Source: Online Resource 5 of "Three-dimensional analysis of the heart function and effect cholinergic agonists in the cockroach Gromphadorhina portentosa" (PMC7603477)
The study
The authors record the heart and its intracardiac valves in the Madagascar hissing cockroach by combining video with a mechanical movement transducer, mostly in dissected, semi-isolated hearts, and test what cholinergic drugs do to them.

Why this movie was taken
The other recordings look at one heart segment; this one views the dorsal vessel (abdominal heart plus thoracic aorta) in a whole animal. An intact, moulting cockroach, with no drug, floats on a fluorescein solution and is filmed from the dorsal side under what the text calls dark light. The bright green-yellow fluorescein lies behind the body as a contrast background; it is not described as injected. Single colour view, no panels. The caption puts anterior at image left, but the frames have no orientation label and the body outline may suggest the opposite, so treat the direction as unsure. Frame interval and scale are not given.

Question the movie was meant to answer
How do the dorsal vessel and body move over time in an intact animal, and what does this suggest about how, and in which direction, hemolymph is carried?

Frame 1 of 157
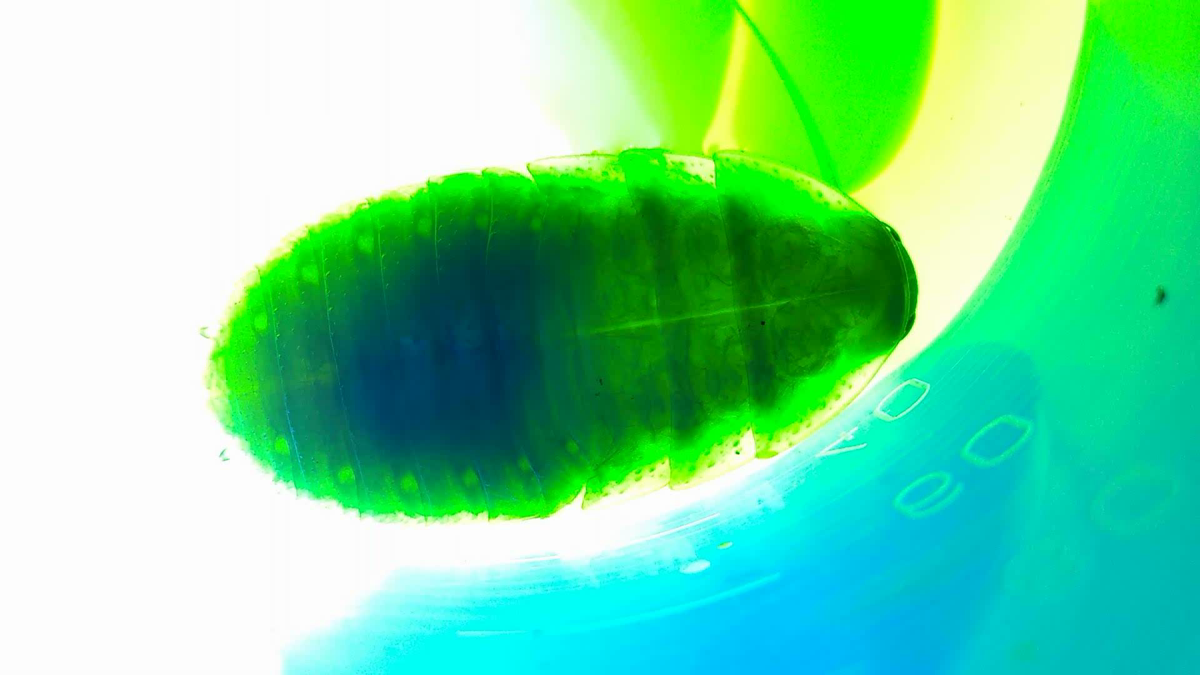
The dorsal vessel is an open-ended tube under the dorsal midline: a muscular abdominal heart that continues as a narrower thoracic aorta. In insects generally, hemolymph enters the heart through paired ostia as it relaxes, and contraction, aided by valves, drives it mainly headward; it then returns through the open body cavity around the organs. Alary muscles and the dorsal diaphragm support the heart, while abdominal movements can shift hemolymph too. With no drug or dissection, this movie asks how vessel and body move together.

The cuticle of this moulting animal is probably still thin and poorly tanned, so light from the fluorescein behind it passes through the margins and much of the thorax. Three broad plates with flared edges look thoracic, and the many narrow segments, ending in small paired projections that could be cerci, look abdominal. That puts the head at the end nearest the dish wall, against the caption, so I leave direction open. The thoracic midline carries a thin pale streak, which could be the aorta or the ecdysial line, where cuticle is weakest. The mid-abdomen is opaque, probably from gut contents and fat body, and hides much of the heart. A single frame cannot show beating or flow.

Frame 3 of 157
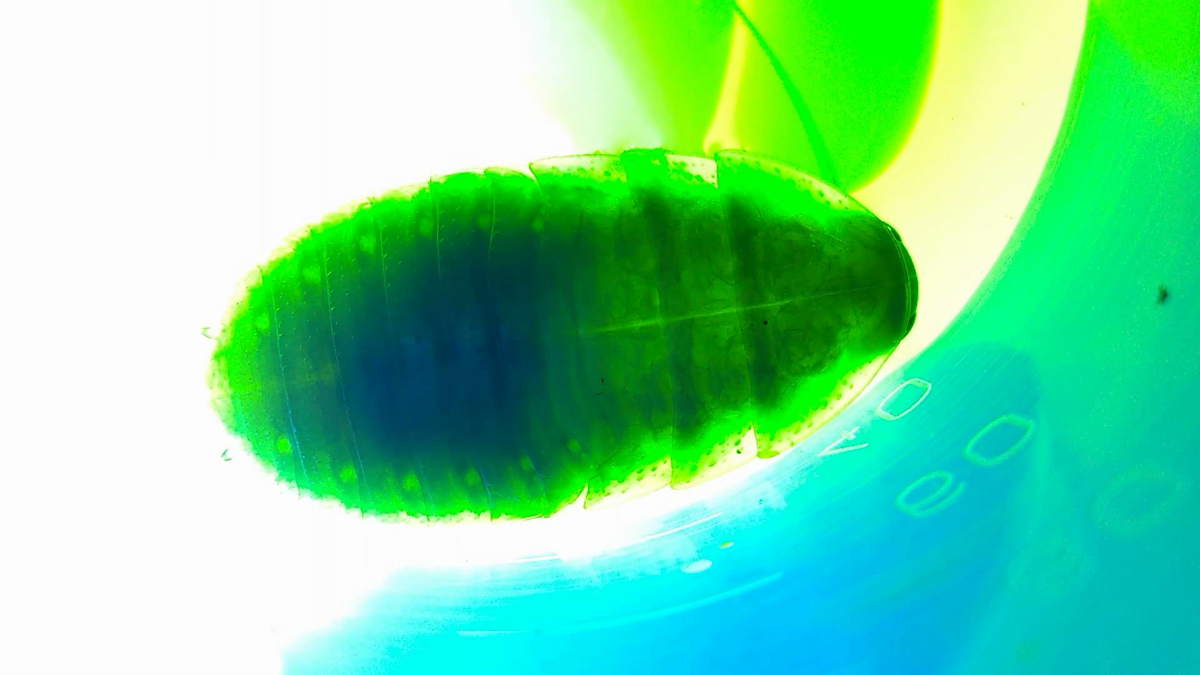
The animal is already making a small body-shortening stroke as the movie opens. Measured against the dish printing, the head cap draws slightly back toward the thorax while the dark speck on the first thoracic plate and the abdominal tip move toward the head. The two ends approach each other by roughly 0.2% of body length over these frames, too little to see without tracking. Because both ends and the thoracic midline move relative to the dish and to one another, this is not drift of the floating animal. Body-wall muscles are the likely source: in other insects, intersegmental and dorsoventral muscles drive such abdominal pumping (PMC6465363).

I cannot identify a heartbeat; the interval may cover only part of one, and the opaque mid-abdomen hides much of the vessel. A faint paler patch on the posterior midline, where the heart should lie, does not clearly change. The pale spots repeating along both flanks are probably spiracles with their tracheal trunks, or thin cuticle over muscle attachments, which fits the abdominal identity given earlier.

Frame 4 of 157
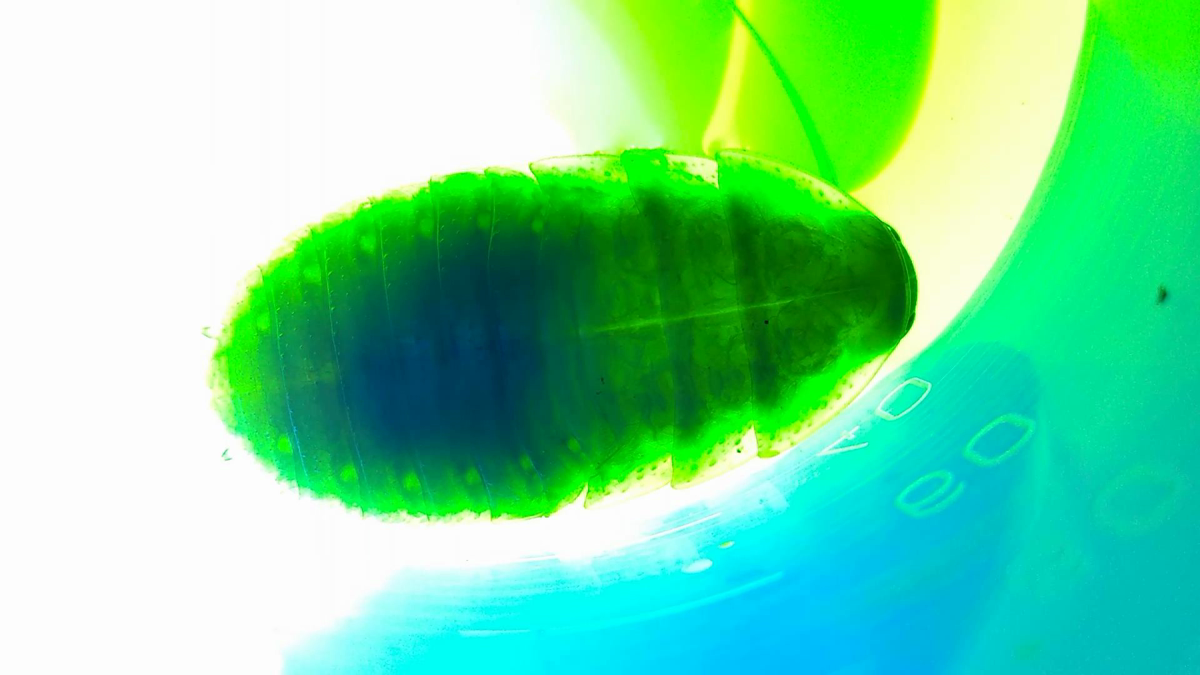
The body-shortening stroke continues in this single step. The abdominal tip and the dark speck on the first thoracic plate each move a little farther toward the head, while the head cap slips back, so the body closes from both ends. The rear flanks also come slightly inward. Shortening and narrowing together would reduce body volume and raise hemolymph pressure, whether the animal is expelling tracheal air, shifting hemolymph or both; no flow is visible to choose between these.

I still cannot identify a heartbeat. The pale patch on the posterior abdominal midline is unchanged, and the blotchy shading of the dark mid-abdomen follows no vessel edge and is probably video compression. The thoracic midline streak shifts with the plates and keeps its course, without a bulge, which fits a fixed ecdysial line at least as well as a vessel between pulses. Flow direction remains open.

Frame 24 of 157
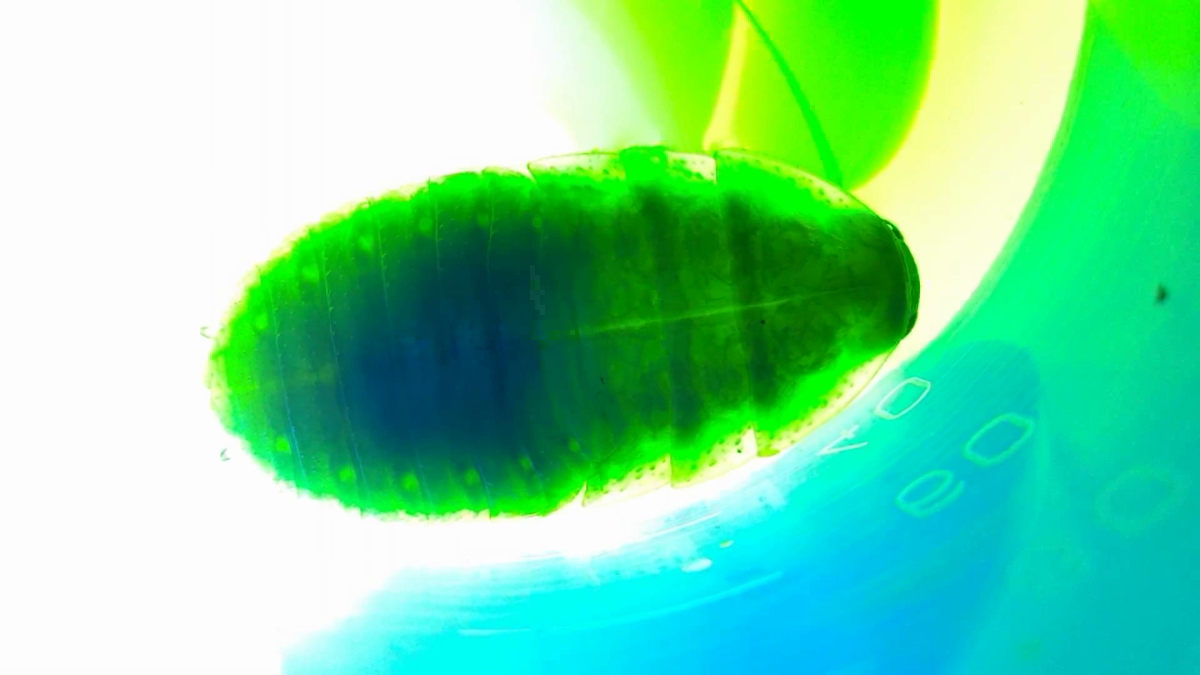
The animal completes its shortening stroke and relaxes. The body is shortest at about frames 5–7, roughly 0.6% below its resting length. The head cap then edges outward while the dark speck on the first thoracic plate and the abdominal tip slip back rearward, and by about frame 16 all three hold still. The thoracic speck swings most, while the abdominal tip moves only about half as far, so the abdominal part is easy to miss beside the dish printing. Opposite movement of head cap and abdomen fits a whole-body pumping stroke better than a neck adjustment. The slower return is probably elastic recoil of soft cuticle, perhaps with muscles relaxing and the tracheal system refilling.

The pale thoracic streak rides with the plates. It does not lengthen or widen, and no pulse travels along it, so it gives no evidence of filling. The stroke could push hemolymph between abdomen and thorax, but nothing here reports the flow or its direction.

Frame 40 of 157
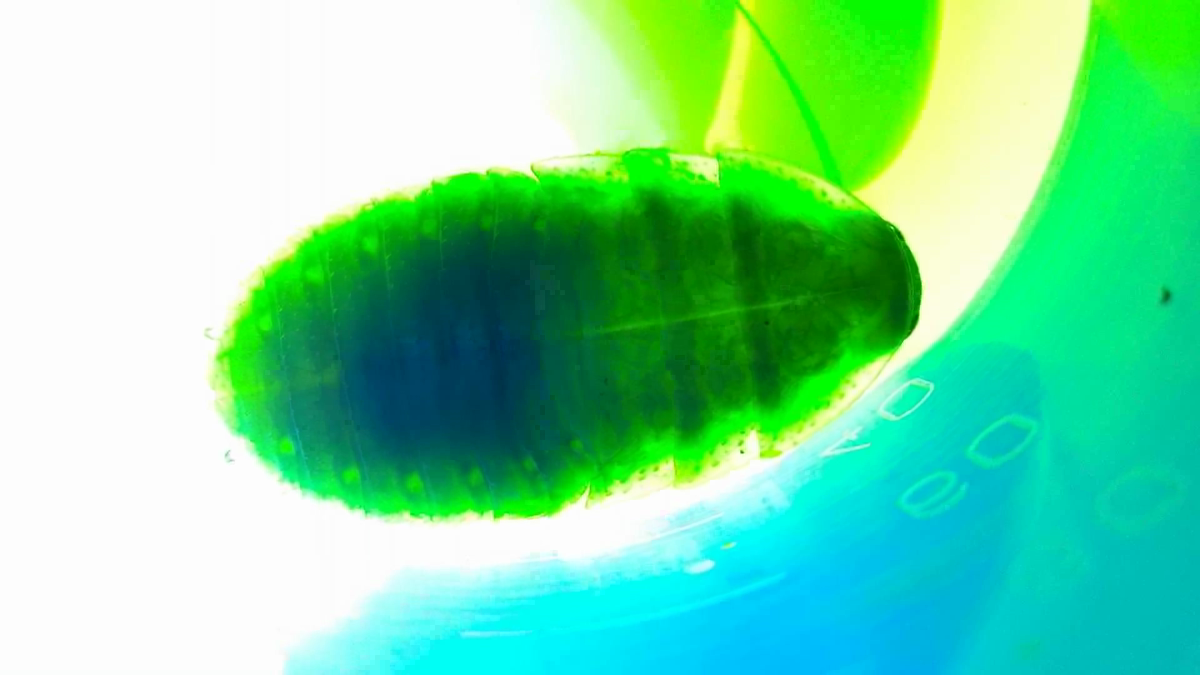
After a pause at rest, the animal makes a second shortening stroke, starting near frame 33 and greatest at about frames 37–39. The abdominal tip, small paired projections and flank spots move headward together, the head cap draws back, and the rear flanks come slightly inward. The body shortens by about 0.6%. The thoracic midline starts later, with the speck moving headward about two frames after the abdomen. Repetition supports a pump-like stroke rather than a posture change. A related blaberid cockroach exchanges gas mainly by abdominal pumping (PMC7563770), so ventilation is plausible; the same stroke would also squeeze hemolymph, and in a moulting animal it could help loosen the old cuticle.

The thoracic streak moves with its plates, and its abdominal end loses contrast together with the neighbouring texture, probably through compression. It carries no travelling pulse. The posterior midline patch does not brighten repeatably, so neither heartbeat nor flow direction is shown.

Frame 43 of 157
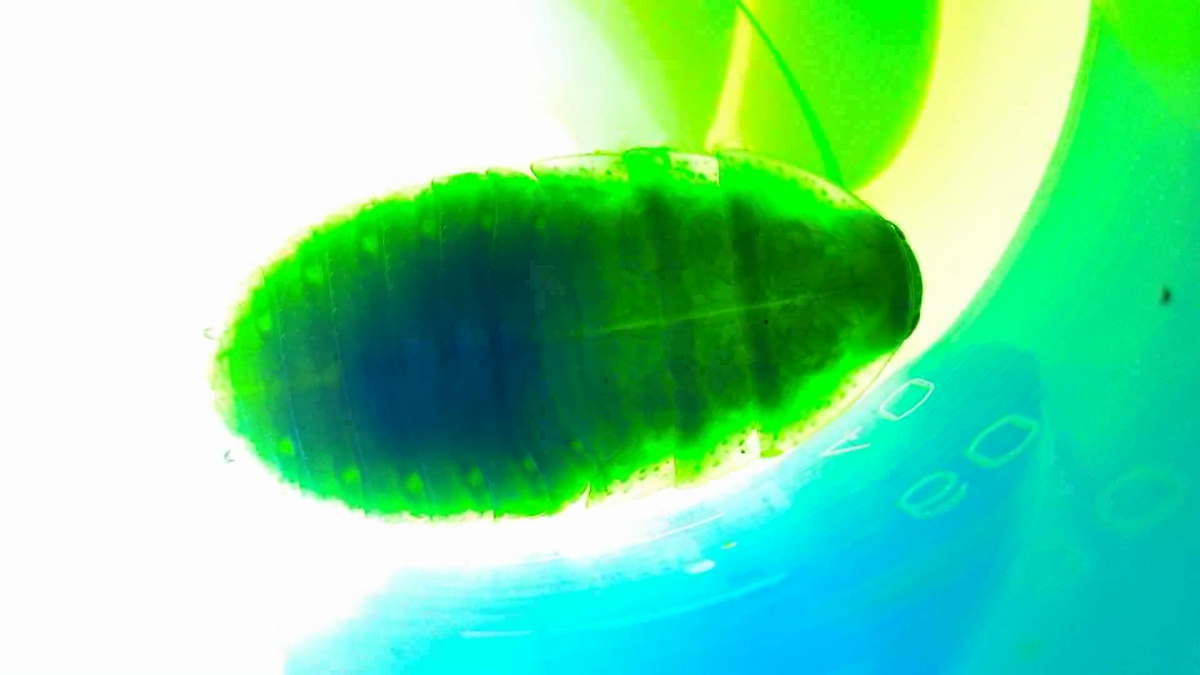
The animal is relaxing from its second stroke. Relative to the dish printing, the abdominal tip slips rearward and the head cap moves back out, so the body regains a little more than half of the length it had lost. The change is under 0.2% of body length across these frames, but both ends move apart in the sense expected of recoil. The recovery is again more gradual than the contraction, which suits muscles letting go while stretched cuticle, air and hemolymph pressure re-expand the body.

The thoracic midline streak keeps its course and width, with no bulge or bright zone travelling along it. A vessel between pulses could look the same as a fixed ecdysial line. The posterior midline patch persists without a clear pulse, leaving heartbeat and flow direction unresolved.

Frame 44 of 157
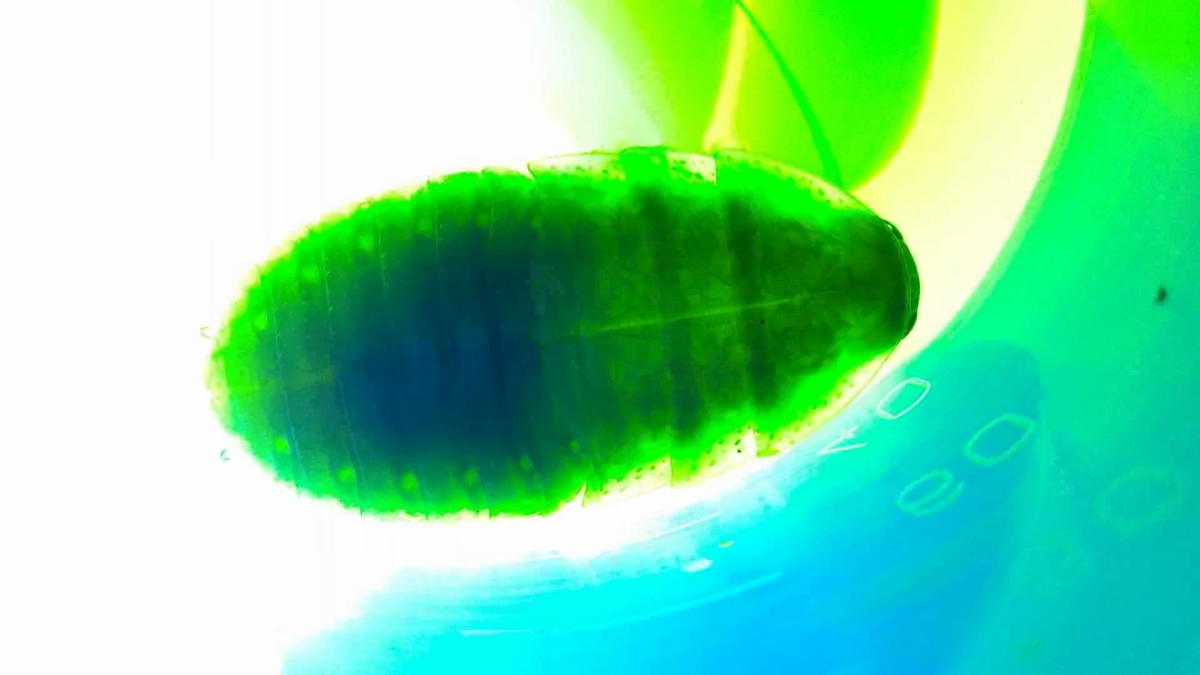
The apparent rearward extension of the abdomen here is not a movement the animal makes in this step. The frame is out of sequence: it matches frames around 21–29, before the second stroke, far better than its neighbours, and the dish printing jumps back with it. What it shows is therefore the earlier resting body. Seen beside the partly contracted animal of frame 43, the rested abdomen has its tip farther to the rear and its head cap farther out, which is the same difference the stroke makes.

No muscle relaxation or pressure change can be dated to this frame. The posterior midline patch and thoracic streak look as they did at rest, without a pulse, so they add nothing about the heart or flow direction.

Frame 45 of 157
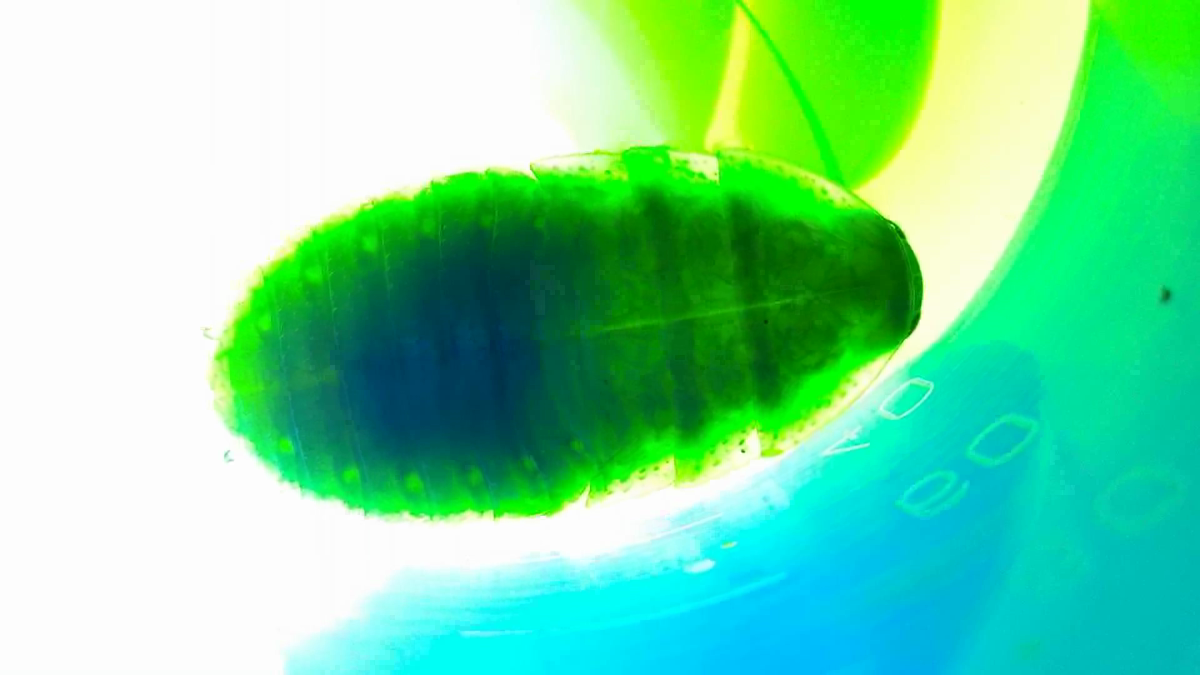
The animal is finishing its relaxation from the second stroke. With the sequence back in order, and compared with frame 43, the abdominal tip sits slightly farther rearward and the head cap slightly farther out relative to the dish printing, so the body has regained most of its resting length. The remaining change is about 0.1% of body length, near the limit of what can be followed. It continues the recovery already under way and is not a new movement. Body-wall muscles are probably close to fully relaxed.

The thoracic midline streak moves with the plates, without widening or carrying a bright pulse, and the posterior midline patch does not clearly brighten. A heart between beats, or one beating too weakly to show through the opaque abdomen, would look the same, so flow direction remains open.

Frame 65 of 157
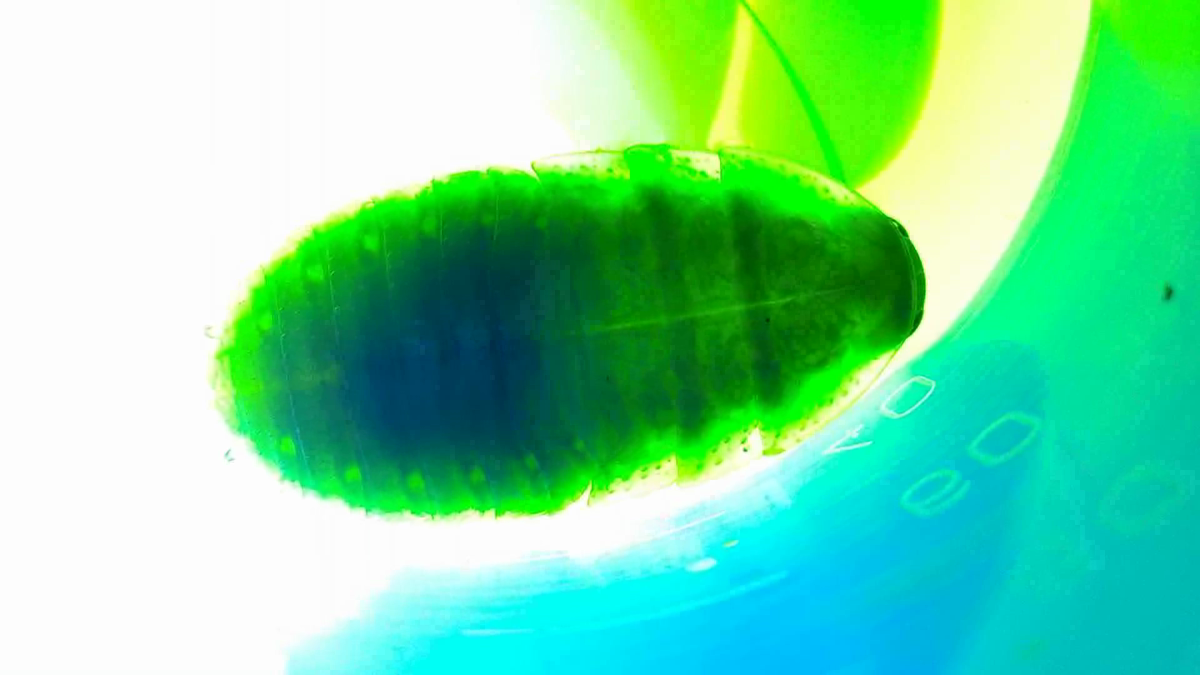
The animal settles into a pause between strokes. The body gains the last of its length by about frame 51–53, as the abdominal tip slips rearward and the head cap moves out, and then holds steady. Abdominal margins, segment borders and paired flank spots keep their spacing for the rest of the interval. This pause is longer than the contraction it follows, so the rhythm consists of brief strokes separated by rest, as would suit intermittent ventilation or pumping. During the pause, body-wall muscles are not visibly displacing hemolymph.

The thoracic midline streak keeps its length and course, without widening or passing a bulge forward, while some patches gain or lose contrast along with the plate texture around them. A fixed ecdysial line, or an aorta between pulses, could look like this. The posterior midline patch shows no repeatable brightening, so heart rhythm and flow direction remain unresolved.

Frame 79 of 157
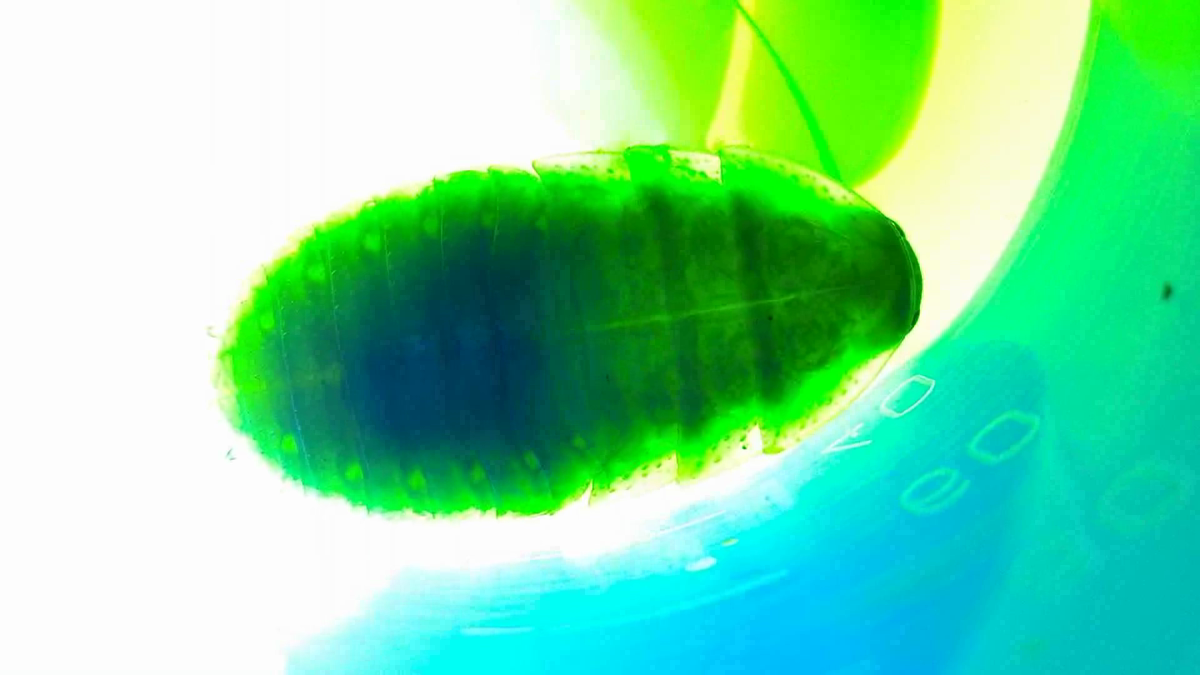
The animal begins a third shortening stroke near frame 73 and is close to its shortest at the end of this interval. The abdominal tip and lower flank spots move headward, the upper and lower flanks draw slightly inward, and the head cap retreats beneath the front of the pronotum. The thoracic midline, marked by the dark speck, swings headward about two frames after the rear abdomen starts. The body loses about 0.7% of its length. The inward movement from rear, sides and front fits coordinated body-wall contraction that compresses air spaces and pressurizes hemolymph. The late thoracic shift could be contents or pressure arriving from behind, or separate thoracic muscles.

This stroke comes about 40 frames after the second, which had followed the first by just over 30, so the rhythm is recurrent but uneven. The thoracic streak keeps its course without widening or carrying a pulse, and hemolymph direction is not shown.

